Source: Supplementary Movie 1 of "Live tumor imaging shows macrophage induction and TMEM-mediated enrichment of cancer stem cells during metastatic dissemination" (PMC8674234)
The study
The authors implant human MDA-MB-231 breast cancer cells into the mammary fat pad of immunodeficient mice and film the living tumour through an implanted window by multiphoton microscopy. A sensor, SORE6>GFP, drives a short-lived green protein when the stem cell factors SOX2/OCT4 or their paralogs are active; cells above a control threshold (SORE6+) are treated as cancer stem cells.

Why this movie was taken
It is the SORE6+ example in a comparison of the movement of sensor-positive and sensor-negative tumour cells; a companion movie shows a negative cell. All tumour cells carry tdTomato (red), and GFP is green, so a SORE6+ cell looks yellow. Blue is probably second harmonic signal from matrix fibres, as in a related figure panel, but is not stated for this movie. Single panel, no added treatment. The clock (h:min:s) runs from 0 to 1:13:30 over 22 frames, about 3.5 min apart if evenly spaced. Scale not given. Tissue drift was corrected computationally for motility analysis.

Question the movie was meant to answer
Does a SORE6+ tumour cell change position or shape over time in the living tumour, and if so how?

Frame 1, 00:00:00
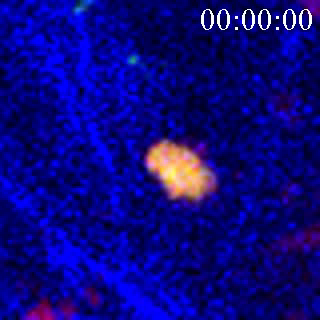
A single MDA-MB-231 cell sits in the living mammary tumour with its SORE6 sensor on: tdTomato, carried by every tumour cell, overlaps with strong GFP, so SOX2/OCT4 or their paralogs have recently been active. Because this GFP is short-lived, its brightness depends on continued synthesis and reflects recent stem-factor activity rather than ancestry. tdTomato-only patches at the margins are probably sensor-negative tumour cells or parts of them; the small GFP-only specks lack clear tdTomato and could be debris or autofluorescence.

Around the cell lies stroma whose fibres, probably collagen seen by second harmonic, form two bands on one side and, more faintly, a third on the other, so the cell lies in a gap between fibres. In other work, breast cancer cells in such tissue move either fast along fibres, or slowly with small protrusions linked to matrix degradation and dissemination (PMC4227649). The movie asks which of these, if any, a SORE6+ cell does.

At the start, the cell is compact and ovoid. Its long axis lies close to the direction of the farther band but points obliquely, by roughly 30 degrees, at the nearer one, whose crest is about half a cell length away. Its edge is slightly uneven, with a faint tdTomato bump on the flank facing away from these bands. The bump lacks the GFP that equally bright parts of the cell's edge carry, so it may be a thin protrusion or a scrap of a sensor-negative neighbour. One frame cannot reveal whether the cell is moving or resting.

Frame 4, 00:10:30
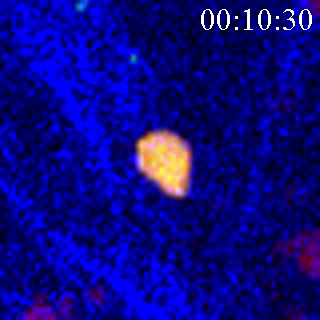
The SORE6+ cell is crawling through the stroma rather than resting. Its body shifts by roughly a quarter of its length toward the nearer fibre band, while the fibres, the GFP speck beside it and the small tdTomato patches beyond the fibres stay nearly in place, so residual drift does not explain the move. The rear leads the change: by 7 minutes it has drawn in by about a quarter of a cell length, then it holds as a blunt tip while the front edges on, for a total gain of about a fifth. The ovoid becomes a teardrop with its broad end forward. This suggests actomyosin contraction at the trailing side paired with modest actin-driven advance, and a tip probably held by remaining adhesions from 7 minutes on.

Two faint tdTomato processes come and go. The bump on the flank away from the fibres is still there at 3.5 minutes and gone by 7. A stub about a fifth of a cell length long stands at the leading, fibre-facing end at 3.5 and 7 minutes and has almost faded by 10.5, while the body moves up behind it. Its place suggests a short exploratory protrusion, but it is close to background, and neither process carries detectable GFP. No long extension forms. GFP remains strong alongside tdTomato, so the sensor stays on as the cell moves.

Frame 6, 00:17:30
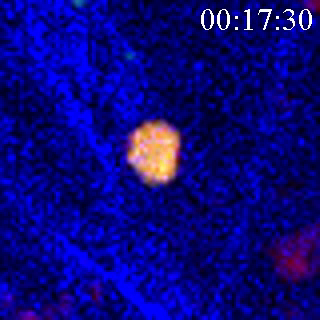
The SORE6+ cell pulls in its tapered rear and rounds up, probably because adhesions at the tip let go under actomyosin tension. Until about 14 minutes the tip draws in only slightly while it narrows. Over the next 3.5 minutes it disappears into the body, a jump of roughly a sixth of a cell length, leaving a broader, blunter end and a more compact cell. This slow narrowing followed by quick retraction resembles the rear release of crawling cells seen in other work, and fits the earlier guess that the tip was anchored.

The front gains about an eighth of a cell length meanwhile, so the body as a whole moves by about a fifth, further toward the nearer fibre band without clearly touching it. The fibres and the small tdTomato patch just beyond them hold their place, and the GFP speck moves only a third as far, so this is real travel rather than tissue shift. One larger patch beyond the fibres dims, so a slight focal change could hide some of the tip. On the opposite side, the large tdTomato-only structure also pushes inward, which suggests a sensor-negative cell moving on its own account. GFP stays strong with tdTomato, showing no obvious sensor loss.

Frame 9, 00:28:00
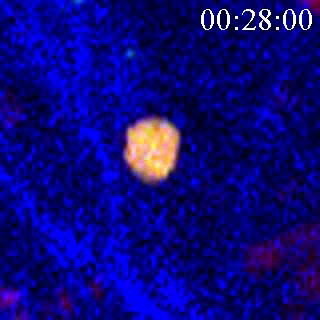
The SORE6+ cell has largely stopped travelling and holds a rounded, slightly broader shape. Over these 10 minutes its centre shifts by only about a twentieth of its length, close to the small shift of the nearby GFP speck, so there is no clear net migration. After the rear pulled in, no new tip, protrusion or leading edge appears. This probably reflects a pause with contractile tension evenly spread around the cortex, before any new front forms, although extensions above or below the plane would be missed.

The surroundings change more. The large tdTomato-only structure on the side away from the fibres reaches further inward, by roughly two-fifths of the SORE6+ cell's length, and becomes more elongated. The fibres and the small tdTomato patch beyond them barely move, so general tissue shift is unlikely; a sensor-negative cell extending or moving fits better, although a change of focal plane may contribute. GFP stays strong with tdTomato in the SORE6+ cell, so the sensor evidently remains on while the cell is nearly stationary.

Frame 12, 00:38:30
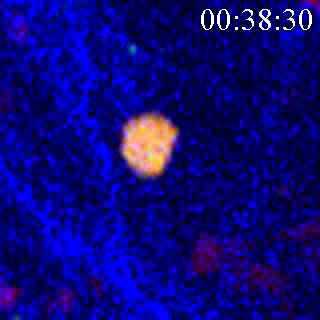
The SORE6+ cell keeps reshaping its edge while making little headway. Its flank facing away from the fibres develops a blunt corner, faint at 35 minutes and clearer by 38.5, and the edge below it draws in, so the rounded body becomes lopsided. This is probably uneven cortical contraction, perhaps with a small actin-driven bulge, but nothing extends far enough to count as a leading protrusion. The cell shifts by about a tenth of its length, part of which the neighbouring GFP speck shares. GFP stays strong, with no obvious sensor loss.

The tdTomato-only structure moves much more: its front advances steadily toward the fibre band by about four-fifths of a SORE6+ cell length, ending in a broad, blunt head with two faint arms behind. Since the speck and the patches beyond the fibres barely follow, uniform drift cannot explain this. It probably is a migrating sensor-negative cell, although an oblique structure crossing a shifting focal plane remains possible, especially as another faint patch appears beyond the fibres.

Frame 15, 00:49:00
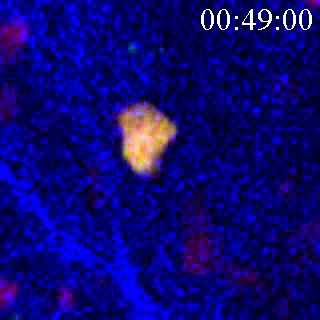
The SORE6+ cell is breaking its rounded symmetry again, perhaps building a new front. Between 38.5 and 45.5 minutes the flank below its blunt corner draws in while the corner itself barely advances, so contraction probably sculpts this corner more than outward growth does. A second shoulder forms on the fibre-facing side. The end nearer the GFP speck broadens and edges outward by about a sixth of a cell length, while the opposite end narrows and nearly holds its place. The speck moves much less, so drift alone does not explain this stretching. The broad end loses about a quarter of its tdTomato, with GFP falling alongside, while the rest of the body keeps nearly all of it. A thin, spreading front would do this, but so would part of the cell leaving focus.

A faint tdTomato strand, roughly half a cell length long, appears between the cell's rear and the nearer fibre band at 42 minutes, reaches the cell's edge at 45.5 and is fading at 49. It could be a thin process of this cell or of a sensor-negative neighbour; no GFP is detectable in it. Meanwhile the tdTomato-only head stops advancing toward the fibres and loses one of its two trailing arms, but from 42 minutes it extends a new dim process toward the SORE6+ cell. That looks more like a cell changing direction than one simply leaving the plane, though patches brightening beyond the fibres show that focus is shifting too. The SORE6+ cell body keeps strong GFP.

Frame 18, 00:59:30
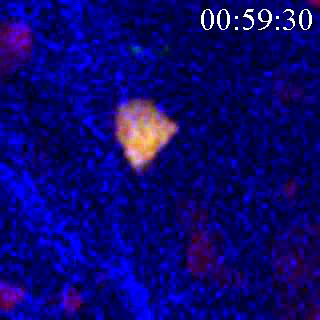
The SORE6+ cell works its contour into a pointed, kite-like shape without launching a long protrusion. The corner facing away from the fibres sharpens by 52.5 minutes, blunts at 56 and is pointed again at 59.5, but its tip barely advances. This suggests local contraction between a few tension-bearing points, perhaps adhesions, with only minor actin-driven pushing. The opposite, narrow end first trails a dim fringe, then tapers and draws in slightly, while the fibre-side flank fills out and straightens. The strand beside the rear is gone by 52.5 minutes.

The broad end keeps its small gain and edges a little further, roughly parallel to the fibres. The GFP speck and most tdTomato-only landmarks shift together the other way, mainly between 49 and 52.5 minutes, so relative to its surroundings the cell creeps forward by about a tenth of a cell length. The tdTomato-only head makes no further advance toward the fibres but keeps its dim process pointing toward the SORE6+ cell.

GFP and tdTomato both dim a little, and their ratio in the cell body stays within its usual frame-to-frame flicker. That points to focus, depth or thinning rather than to a fall in stem-factor reporting, so the sensor remains on.

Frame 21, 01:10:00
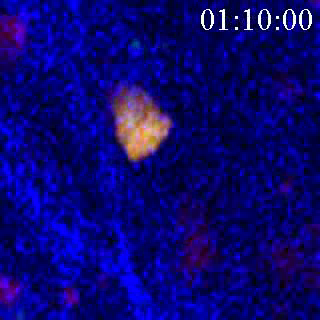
The SORE6+ cell turns its broad end into a more definite front and creeps toward the GFP speck. The narrow rear draws in and the front advances together, in small steps at every time point, with the larger gains by 66.5 minutes. The speck and tdTomato-only patches shift the same way by half as much or less, so beyond this shared tissue motion each end moves by somewhat under a tenth of a cell length. This strengthens the earlier slow-creep reading.

The pointed corner blunts and draws back slightly while the front pulls further ahead of it, so the front becomes a dim, blunt lobe. The cell is probably contracting at its rear while actin pushes a broad protrusion, slow and without fast streaming along the fibres.

The lobe is dim in both tdTomato and GFP, and carries as much GFP as other parts of the cell with the same tdTomato. It is therefore probably thin or partly out of focus rather than short of sensor protein; the body stays GFP-positive. The tdTomato-only head fades, still with its dim process toward the SORE6+ cell, and only follows the tissue.

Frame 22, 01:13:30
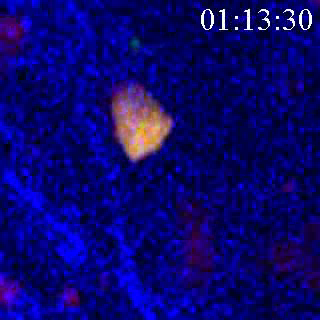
The SORE6+ cell essentially holds its new polarity in these last 3.5 minutes. The narrow rear and the corner facing away from the fibres stay nearly in place, and the blunt front lobe keeps its extent, with any gain no larger than frame-to-frame flicker. Because the lobe persists rather than collapsing, it is more likely a real, adhesion-supported protrusion than a passing focal effect, though its dim tdTomato rim still fits a thin or out-of-focus edge. The fibre bands show no change that would suggest matrix remodelling.

Over the whole movie, this cell repeatedly reshapes, retracts its rear and builds a broad front, and its small steps add up: it ends about four-fifths of its starting length away, on a nearly straight path, while the fibres shift by about a tenth of that length. It first closes on the nearer fibre band, then moves on beside it at a steady distance without streaming. That fits the slow, protrusive mode better than the fast one, although matrix degradation is not reported here. GFP persists throughout, in step with tdTomato, so the sensor stays on. One cell cannot show that this behaviour depends on stem-factor activity.

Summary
A SORE6+ tumour cell moves slowly but persistently through mammary stroma by alternating contraction, rear release and protrusion; the forces and adhesions are inferred, since only shape is visible. The compact ovoid cell at 0 min draws in its rear and becomes a teardrop by 10.5 min. Its tapered rear pulls in between 14 and 17.5 min, and it stays rounded and almost stationary through 28 min. From 35 min a blunt corner appears on the flank facing away from the fibres, giving a kite-like shape by 59.5 min. Front and rear then creep forward together, and the front becomes a dim lobe that persists to 73.5 min. GFP and tdTomato dim together, mostly in the lobe, while their ratio in the body stays steady, so the sensor stays on.

The cell ends about four-fifths of a starting length away; relative to the fibres the figure is nearly the same, and relative to the GFP speck about 0.7. Half of this travel comes in the first 17.5 min, while fibres and nearby patches hold still.

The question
Largely answered for this cell. It clearly changes shape, from ovoid (0 min) to rounded (17.5 min), lopsided (38.5 min), kite-shaped (59.5 min) and front-lobed (73.5 min). It also changes position, on a nearly straight path: it first approaches the nearer fibre band, halving the gap by about 38 min, then moves on beside it. If the cell is 15–20 µm long, a guess because no scale is given, its average speed is about 10–13 µm/h, within the 2–15 µm/h reported for slow breast tumour cells and below the 22–250 µm/h of fast ones (PMC4227649), although the first 17.5 min are about twice as quick. By contrast, the elongated tdTomato-only cell in the companion movie crosses more than two of its own lengths in about 12 min. Matrix degradation cannot be seen, and one cell of each kind cannot link slow movement to stem-factor activity.

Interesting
Polarity may survive rounding. The late front forms on roughly the side toward which the cell first moved, after a pause of more than 10 minutes. The nearby fibres, a lasting adhesion or a chemical cue could store direction; in cultured 3D matrix, rear tension feedback gives moving cells directional memory (PMC6863396). Confidence is moderate for the persistence, low for the cause; track many cells and image Rac or Cdc42 activity through pauses.

The corner may be a partial anchor. From 38.5 to 73.5 min it shifts by about a seventh of a cell length, against about a third for the front and a fifth for the rear. Adhesion to matrix or a neighbour is plausible, but it does not stay fixed. Confidence is low; image paxillin with sharper fibre signal, or inhibit integrins.

Faint tdTomato processes come and go at the cell's edge: a flank bump and a leading stub before 10 min, and a strand near the rear at 42–49 min. None has detectable GFP, so they could belong to sensor-negative neighbours. However, in the paper's high-magnification movie of another SORE6+ cell, spiky protrusions also show tdTomato with almost no GFP, so these could be this cell's own protrusions. Confidence is low; take z-stacks at higher magnification and stain for Tks5 and cortactin.

